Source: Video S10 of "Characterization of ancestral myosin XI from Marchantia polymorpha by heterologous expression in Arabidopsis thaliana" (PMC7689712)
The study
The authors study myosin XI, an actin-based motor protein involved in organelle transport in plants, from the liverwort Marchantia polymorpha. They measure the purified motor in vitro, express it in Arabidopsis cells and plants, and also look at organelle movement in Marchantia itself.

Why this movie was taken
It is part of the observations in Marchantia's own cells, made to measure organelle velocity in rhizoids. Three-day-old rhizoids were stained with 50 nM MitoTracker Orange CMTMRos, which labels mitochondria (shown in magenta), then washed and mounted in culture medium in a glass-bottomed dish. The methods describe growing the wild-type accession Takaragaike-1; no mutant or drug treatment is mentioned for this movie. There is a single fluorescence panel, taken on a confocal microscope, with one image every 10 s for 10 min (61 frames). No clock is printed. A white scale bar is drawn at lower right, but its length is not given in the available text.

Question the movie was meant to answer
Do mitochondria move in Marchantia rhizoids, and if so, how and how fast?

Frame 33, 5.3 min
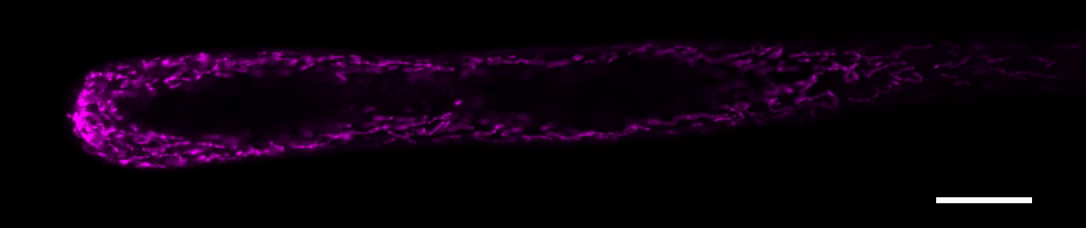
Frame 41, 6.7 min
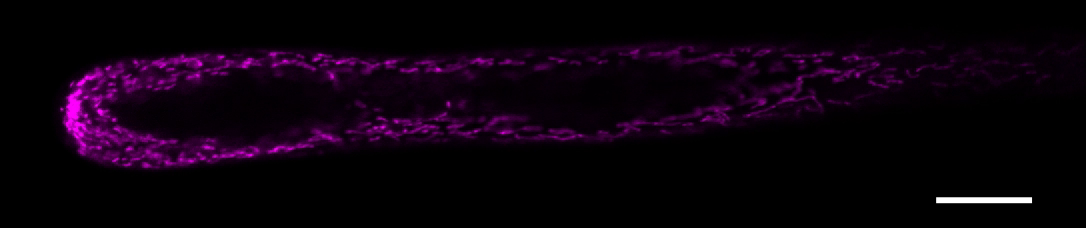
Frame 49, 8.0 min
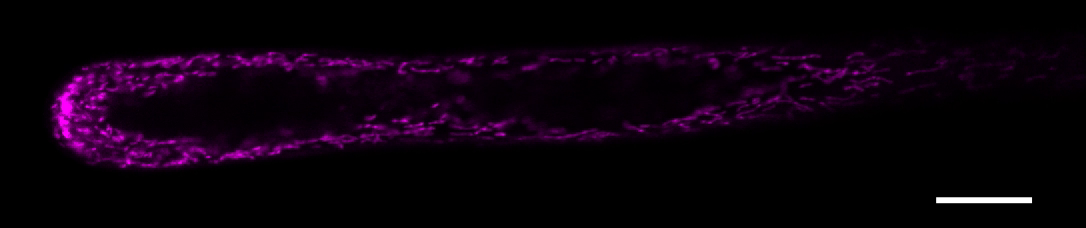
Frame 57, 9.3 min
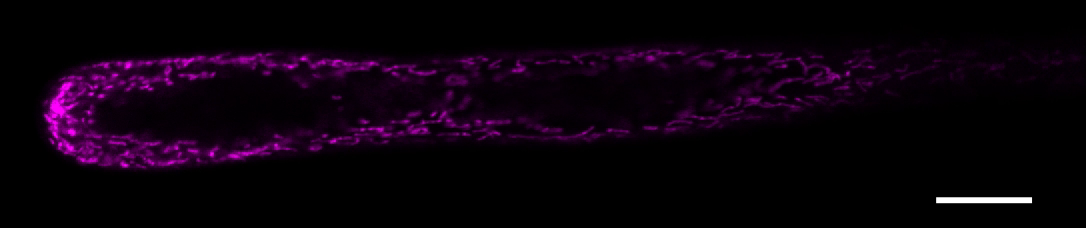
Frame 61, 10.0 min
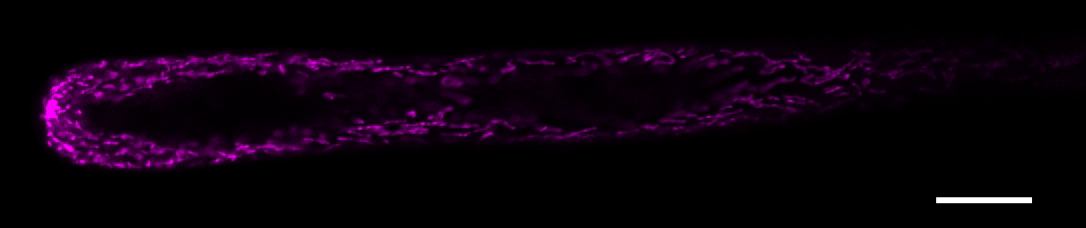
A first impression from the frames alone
The apical mitochondrial plate loosens, re-forms and shrinks while tip advance stays nearly constant. Seen: the plate is compact until about 4.8 min, is gapped and lopsided near 5.3 min, is compact and centred by 6.5-7.3 min, breaks up by 7.7-8.2 min, and gathers into a small patch by 9.7-10 min. The dense area ends well below its starting size, while the apex advances at much the same pace. Inference: local mitochondrial crowding is not tightly coupled to growth rate over minutes, and retention may follow a fluctuating apical actin or calcium structure. Two loosening episodes cannot establish an oscillation, and focal shifts could contribute.

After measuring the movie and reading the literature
Mitochondria behind a growing rhizoid tip reshuffle
In one growing liverwort rhizoid the crowd of mitochondria behind the tip thinned, partly recovered and thinned again over ten minutes without a detectable matching change in growth, but the swings are about as large as those elsewhere in the cell and the lasting loss could be a slow focus shift plus dimming.

What cannot be tested comes first: there is one rhizoid, one optical plane and no label for actin, microtubules or calcium. Everything below concerns 1 cell with two thinning phases and one recovery.

Mitochondria crowd into a band behind a small clear zone at the tip. Video S9 is transmitted light of the same cell, registered to S10, so growth can be read from the wall. The tip advances 0.663 um/min, nearly linearly, and the tracker recovers known shifts to 0.014 px.

The band does change. Core intensity falls from about 165 to 140-145 by 4 min, recovers to about 160 at 6.2-7.3 min, and ends near 138. Bleaching cannot give the recovery. The first thinning began while the first reader called the plate compact. The brightest spot shifts sideways by nearly 2 um.

The net shrinkage is weaker than it looks. Area above a high brightness falls 40%, but apical signal falls 13% and the front share is unchanged; dimming the first frames by 12% gives about 60% of the area loss. Wall contrast in S9 also falls by about 40%, suggesting slow focus or tilt change, though it did not track the episodes after detrending, and rearward sharpness held.

Are the episodes special? By size, not clearly: 5 of 19 separate patches elsewhere vary as much after scaling for brightness, and 10 of 19 after matching display clipping. By persistence, perhaps: only 1 of 19 patches was more correlated with itself a minute later. That speaks against pure turnover, so I give ordinary turnover with focus and dimming about 60%, and a fluctuating scaffold 22%. Both are inferred. A microtubule focus known behind Marchantia rhizoid tips is as good a candidate as actin or calcium.

The growth half is partly supported. Plate intensity and speed are uncorrelated at zero lag (r = 0.05, p = 0.88), where an injected 10% effect was found in 98.5% of simulations. Against a clean reading, the last loose window was 14% faster than the compact one before it (0.694 vs 0.608 um/min), within the null (p = 0.39), and speed about a minute later correlates at 0.48 (p = 0.65), where power is only about 55%. Lagged coupling is therefore open.

The source reports mitochondrial speed and tip growth, not this. The nearest opened paper describes tip-high organelles, a mitochondria-free apex, and argues that compartmentalisation may not be critical for growth in moss. What remains new is one single-cell time course, of low interest until repeated.

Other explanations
1. Fluctuating apical cytoskeletal structure holding mitochondria: about 22%. For: persistence at 1 min, coherent sideways movement; moss actin focus that varies in position; Marchantia microtubule focus behind the tip. Against: amplitude not unusual; no label.
2. Focus or tilt alone explains trend and episodes: about 13%. For: falling wall contrast; raw correlation 0.69 of plate/shank ratio with wall contrast. Against: 0.30, p = 0.51 after detrending.
3. Dimming (bleaching or loss of potential) plus clipping explains all: about 5%. For: shank bright signal -6%, whole frame -8%, and 12% dimming mimics most area loss. Against: recovery at 6-7 min.
Separate question, growth coupling: zero-lag effect of 10% or more per SD is not supported; lagged or weaker coupling is open.
Separate question, oscillation: two thinning phases cannot decide it.

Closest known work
Nearest: PMC3476433 (opened at passages). Same: moss tip-growing cells with tip-high organelles, 2-3 um mitochondria-free zone, slow movement, and the argument that organelle compartmentalisation may not be critical for tip growth. Differs: moss, comparison between cell types; no within-cell density-versus-growth time course in the passages read.
PMC2684639 (opened at passages): moss apical actin focal point of varying position. Differs: actin, not mitochondria.
PMC8177534 (opened at passages): microtubule focus just behind the apex of Marchantia rhizoids. Differs: no mitochondria in the passages read.
PMC5853864, PMC5371762 (abstract openings only): oscillating pollen-tube growth.
Left as new: one time course of apical mitochondrial density against wall-measured growth in a single Marchantia rhizoid.

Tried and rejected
Fixed-brightness area as proof of shrinkage: 12% dimming mimics most of it. Focus as cause of each episode: unsupported after detrending. Total cap signal versus wall fringe: sign flips from 0.87 raw to -0.42 detrended, not used. Constant speed in every window: the last loose window was 14% faster, inside the null. Lagged coupling: r = 0.48, p = 0.65, underpowered. Front share versus speed: r = -0.45, p = 0.12, not claimed either way. Steering: lag correlations 0.15 to -0.59, significance untested, apex shift about 1 px. Repeated frames: frame differences show none.

